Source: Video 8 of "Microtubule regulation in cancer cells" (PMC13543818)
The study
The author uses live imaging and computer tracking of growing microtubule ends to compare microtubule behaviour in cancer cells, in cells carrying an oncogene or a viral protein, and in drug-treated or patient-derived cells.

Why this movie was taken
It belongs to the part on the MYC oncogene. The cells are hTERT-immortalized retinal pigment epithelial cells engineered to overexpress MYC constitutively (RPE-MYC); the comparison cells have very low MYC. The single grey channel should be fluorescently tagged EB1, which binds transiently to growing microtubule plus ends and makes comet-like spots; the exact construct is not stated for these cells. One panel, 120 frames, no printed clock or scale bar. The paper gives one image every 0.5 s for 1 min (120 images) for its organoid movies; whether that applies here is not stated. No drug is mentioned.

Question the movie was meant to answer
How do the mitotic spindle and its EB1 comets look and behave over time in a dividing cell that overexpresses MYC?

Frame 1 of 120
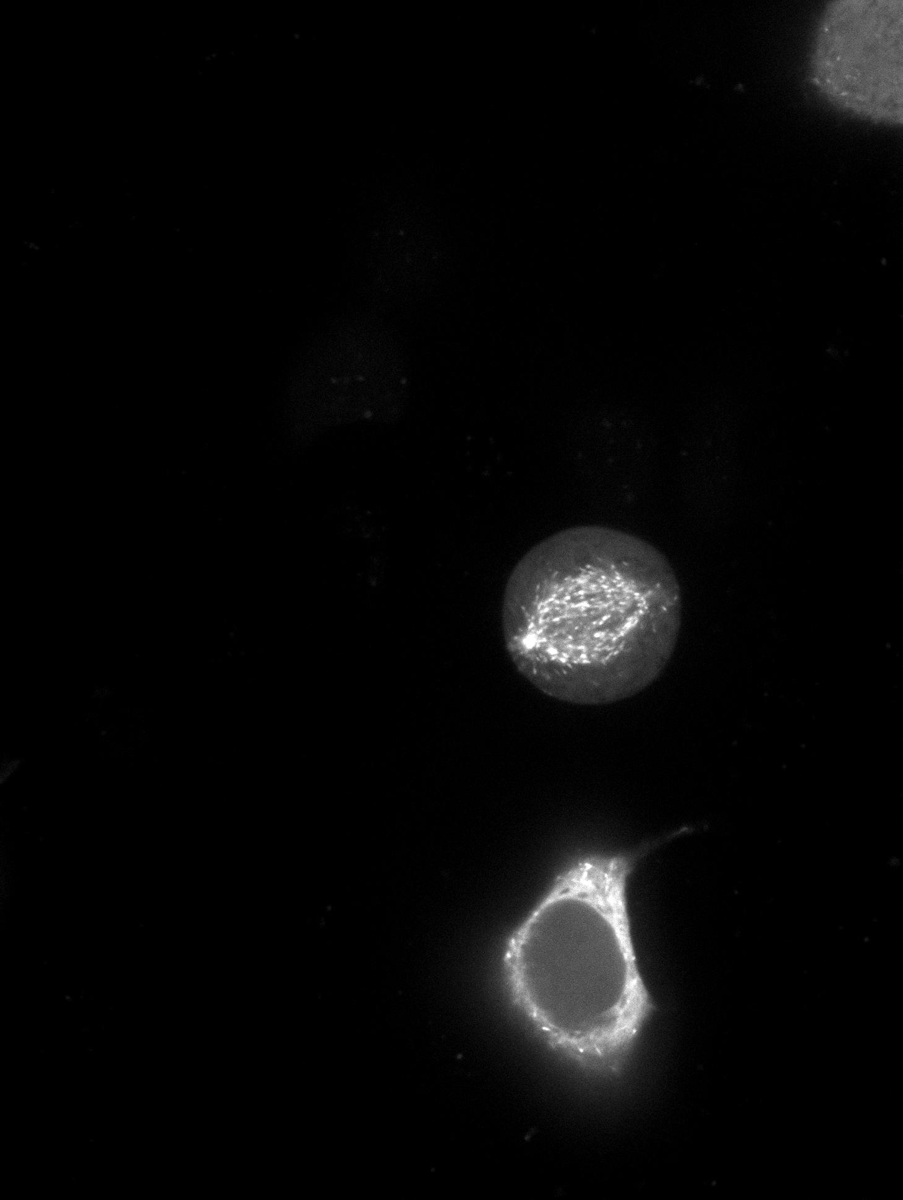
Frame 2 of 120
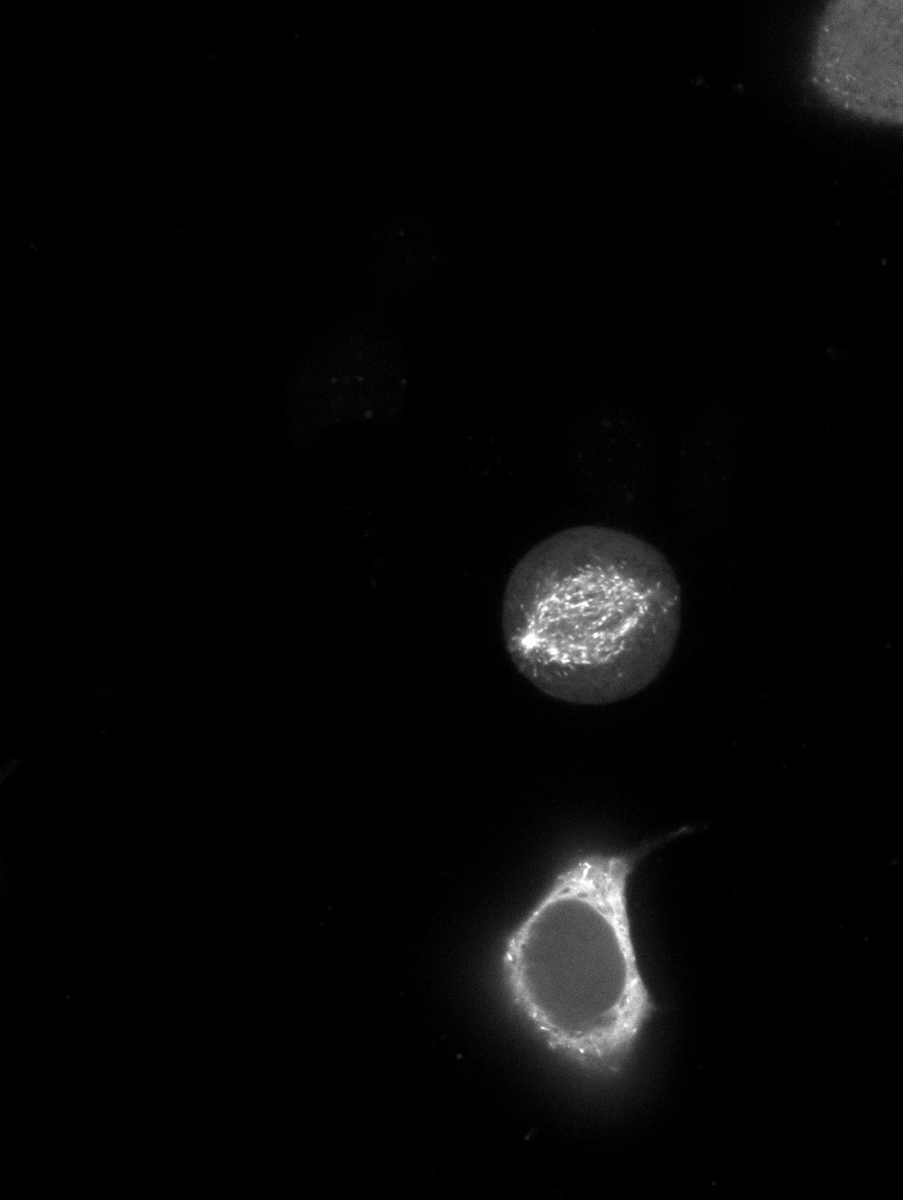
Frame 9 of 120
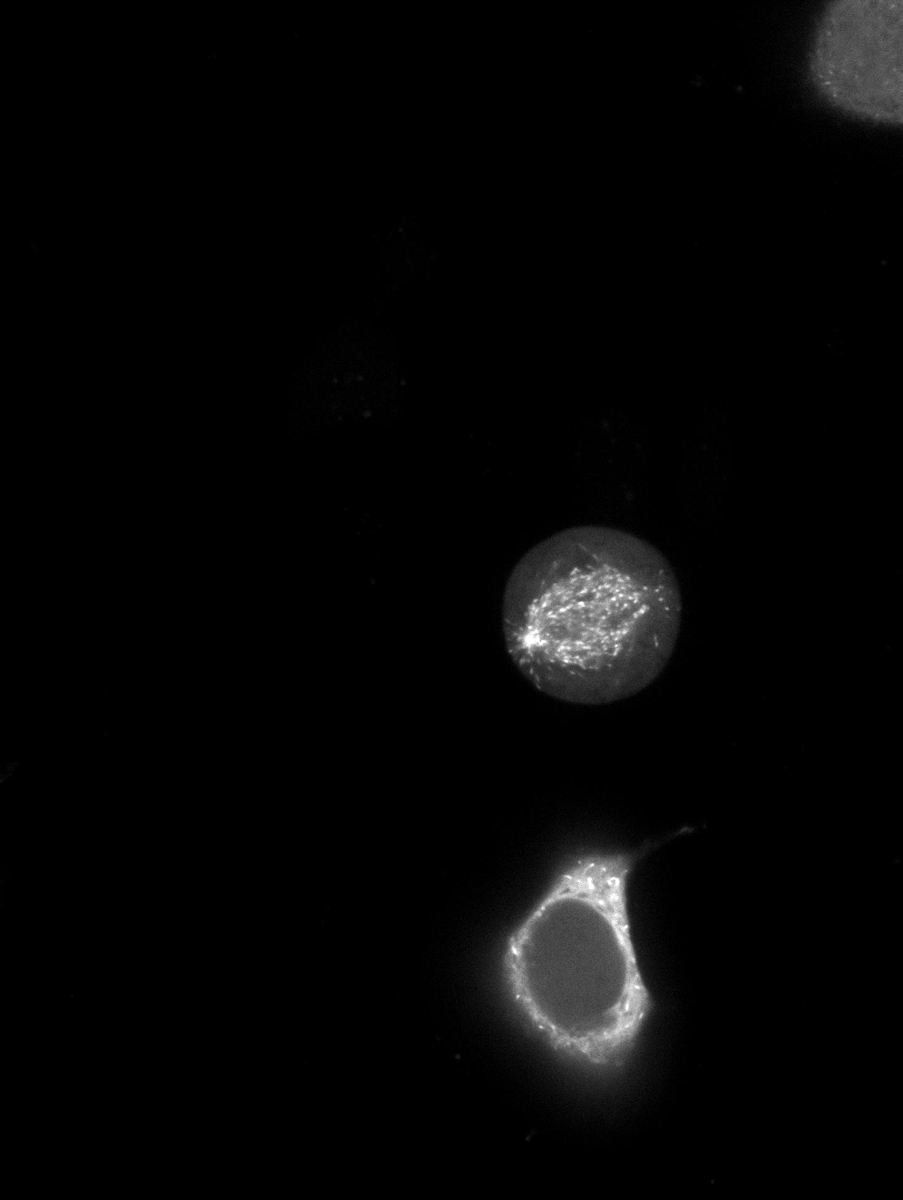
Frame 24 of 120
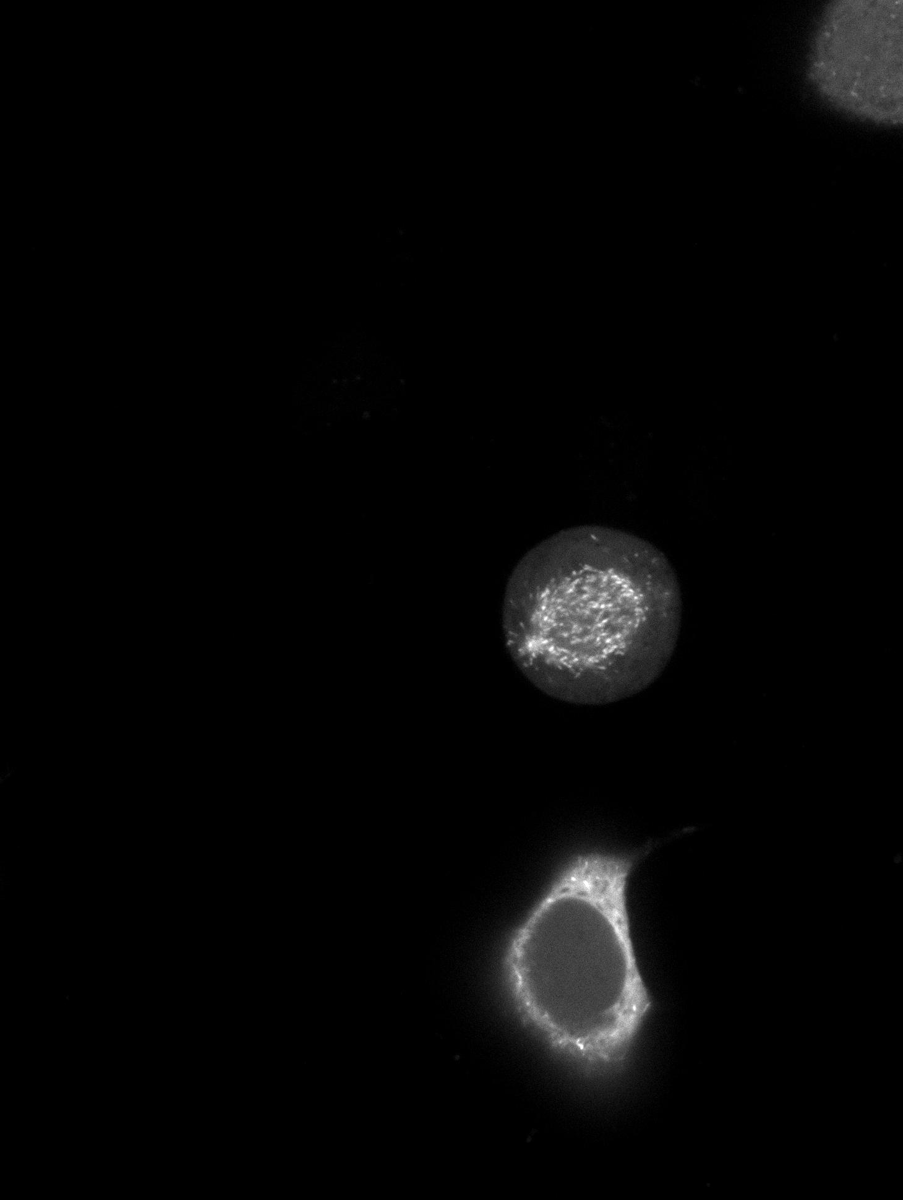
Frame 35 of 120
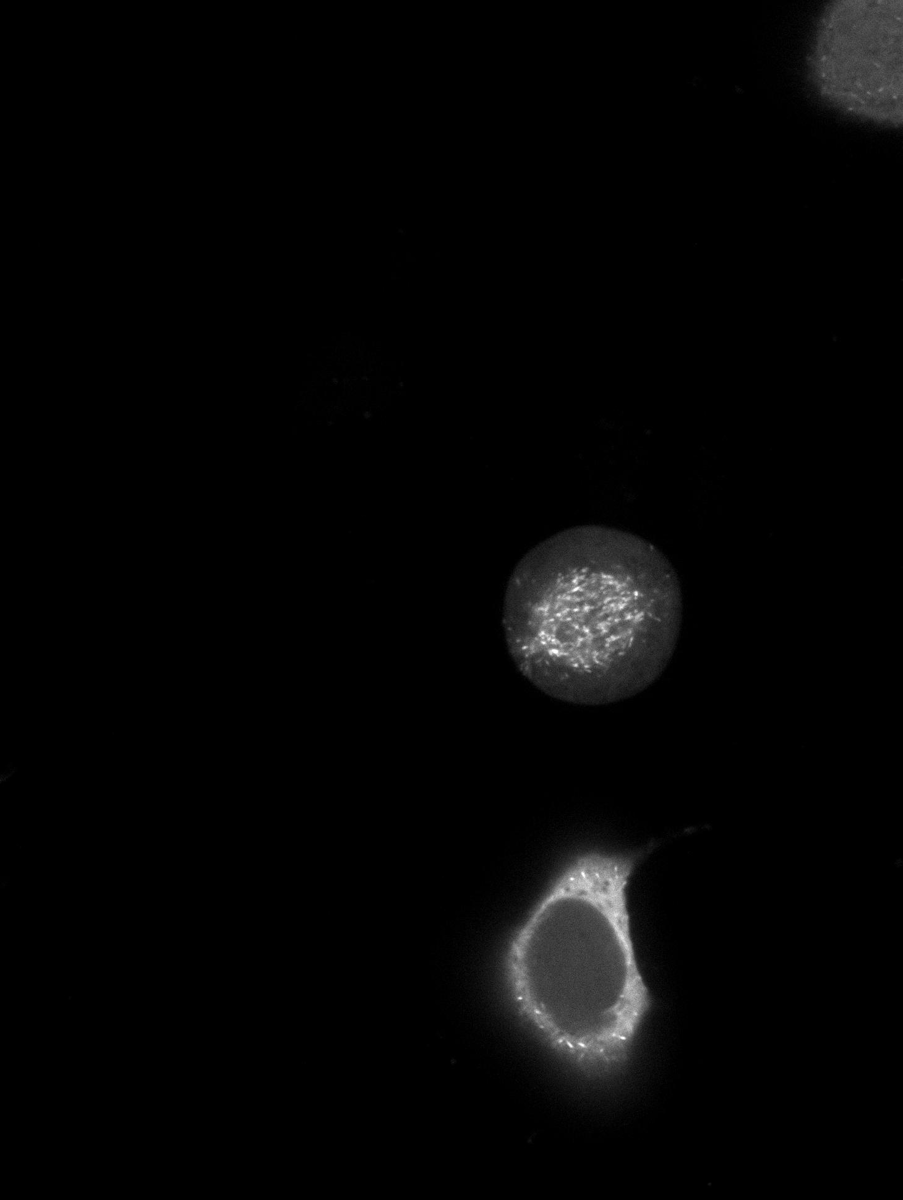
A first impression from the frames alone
Bipolar spindle rocks repeatedly at nearly constant length without anaphase. Seen: the axis swings to and fro by up to about 18 degrees, with extremes near frames 24, 50, 61, 80, 93 and 102, while spindle length changes by only a few per cent and the interphase neighbour does not turn. Known from other work: control HeLa spindles barely move in metaphase, and large oscillations accompany excess cortical NuMA and dynein. Inference: unbalanced cortical pulling on astral microtubules is possible. The steady outline does not exclude rolling of the whole cell, because a circular outline looks the same when it rotates. A MYC link is untested.

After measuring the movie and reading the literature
Spindle rocks inside a non-turning cell
In one MYC-overexpressing cell, the chromosome-separating spindle swings to and fro by up to about 20 degrees while the outer cell stays almost still; the source paper already reports this rocking, and no available movie tests whether MYC causes it.

First, what could not be tested: no movie is identified as low-MYC RPE, there are no z-stacks, no perturbation of cortical force and no frame interval. Cause and mechanism therefore stay open.

The rocking itself is real, in one cell. Two measures of the spindle axis give the same trace, turning at about frames 23, 50, 62, 80, 93 and 102, between about 10 and 31 degrees, with one swing of about 20 degrees in 18 frames. Unusable frames were left out, the neighbour does not oscillate, and the cell drifts only about 3 pixels. The reader's frames are right. Two details need correcting: mask length varies by about 11 per cent, and the left pole goes in and out of focus, so the motion is partly out of plane. That coupling is loose: length is unrelated to angle over the whole movie (r=-0.12) and related only from frame 41 (r=-0.70). The second pole is never sharp.

The reader left whole-cell rolling open because a round outline hides rotation. I tested it with cytoplasmic texture away from the poles. Texture beside the spindle follows 44 per cent of its turn, texture near the edge 6 per cent, up to 15 per cent between swing extremes, and the outline turns 1 degree or less; an added artificial rotation was recovered. The texture moves with the cell rather than the camera in 7 of 8 comparisons. The HBL-100 cell of Video 3 gives the same profile, 48 falling to 10 per cent; the small swings of the lower Video 9 cell leave it inconclusive, with an outer value of 51 per cent. So in 2 of 2 clearly rocking cells the spindle turns within the cell. That it drags the nearby cytoplasm is inferred.

Torque between astral microtubules and the cortex is the natural drive. Moving cortical NuMA rotates human spindles, and excess cortical NuMA and dynein comes with large oscillations. Neither protein is visible here, and the author suggests pushing for HBL-100. The HBL-100 cell rocks more than this one, and the multipolar MYC spindle of Video 10 hardly turns, so a MYC cause is not supported by these movies.

The source paper already reports the rocking and cites this movie. I found no angle numbers or low-MYC comparison in the passages read; no figure or supplement could be opened. What is added is small: the motion is internal.

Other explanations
1. Whole-cell in-plane rolling: predicts outer texture and outline turn with the spindle; found 6-15% and 1 deg or less, with a working control and texture that is mostly not camera pattern. About 4%. Not excluded for the Video 9 lower cell.
2. Apparent rotation from out-of-plane tilt of an asymmetric spindle: supported by pole defocus and late length coupling. But the bright left pole moves sideways and internal texture turns the same way. Contributes; about 15% as sole cause. Needs z-stacks, not available.
3. Focus drift, bleaching or threshold artefact: two angle measures agree, neighbour does not oscillate. Under 3%.
4. Astral pushing and bending, the source author's suggestion for HBL-100 rotations: not separated from pulling; no test possible here.
5. MYC-caused rocking: asserted by the paper, no low-MYC movie; an HBL-100 cell also rocks, more strongly. Cannot tell; about 25%.
6. Imaging stress (signal bleached to about half): not excluded; about 10% contribution.

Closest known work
Nearest: PMC13543818 (source, opened): same movie, same claim of rocking; differs in giving no angle numbers or cortex test that I found. Left as new: only the radial measurement that the outer cell stays still.
PMC6599018 (opened, passages): control HeLa spindles move minimally in metaphase, TYRO3 depletion gives extensive oscillations with excess cortical NuMA/dynein; same kind of motion, but 1 min frames, other cell type, no MYC.
PMC6037482 (opened, passages): light-induced cortical NuMA rotates the spindle about 90 deg within 15 min in human cells; a sufficient force source, but directed, not rocking.
PMC6320846 (opened, passages): VEGFR inhibitors cause spindle rotation out of the optical section in HeLa S3; same out-of-plane feature, drug-induced.
PMC6731591 (opened, passages): MYC-high cells have shorter, wider metaphase spindles; passages read report no rocking, and abnormal phenotypes were rare without drugs, which speaks mildly against MYC alone disturbing spindles.
PMC11040394 (title and abstract only): shorter spindles in MYC/TPX2-high lines; no motion in the abstract.
PMC6240335 (word search only, no match). The author's earlier MDA-MB-231 rotation work (Matov 2024f, Matov 2015) was searched for and not found here, so it is unread.

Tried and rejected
First annulus test at r 60-84 gave a following ratio of 0.4-0.5, which looked like partial rolling; splitting by radius and removing pole sectors traced this to inner radii and pole comets. Boundary harmonics 3 and 5 correlated with angle (0.52, 0.67), but that threshold used local brightness; one threshold per frame gave 1 deg or less. Brightest-spot pole tracking jumped when the pole defocused and was not used for angle. The camera-pattern test first crashed and was rerun. The same radial test on Video 9: lower cell inconclusive; upper cell gave about zero following (-0.06 to 0.01), not counted because its near-round spindle outline makes the angle unreliable.

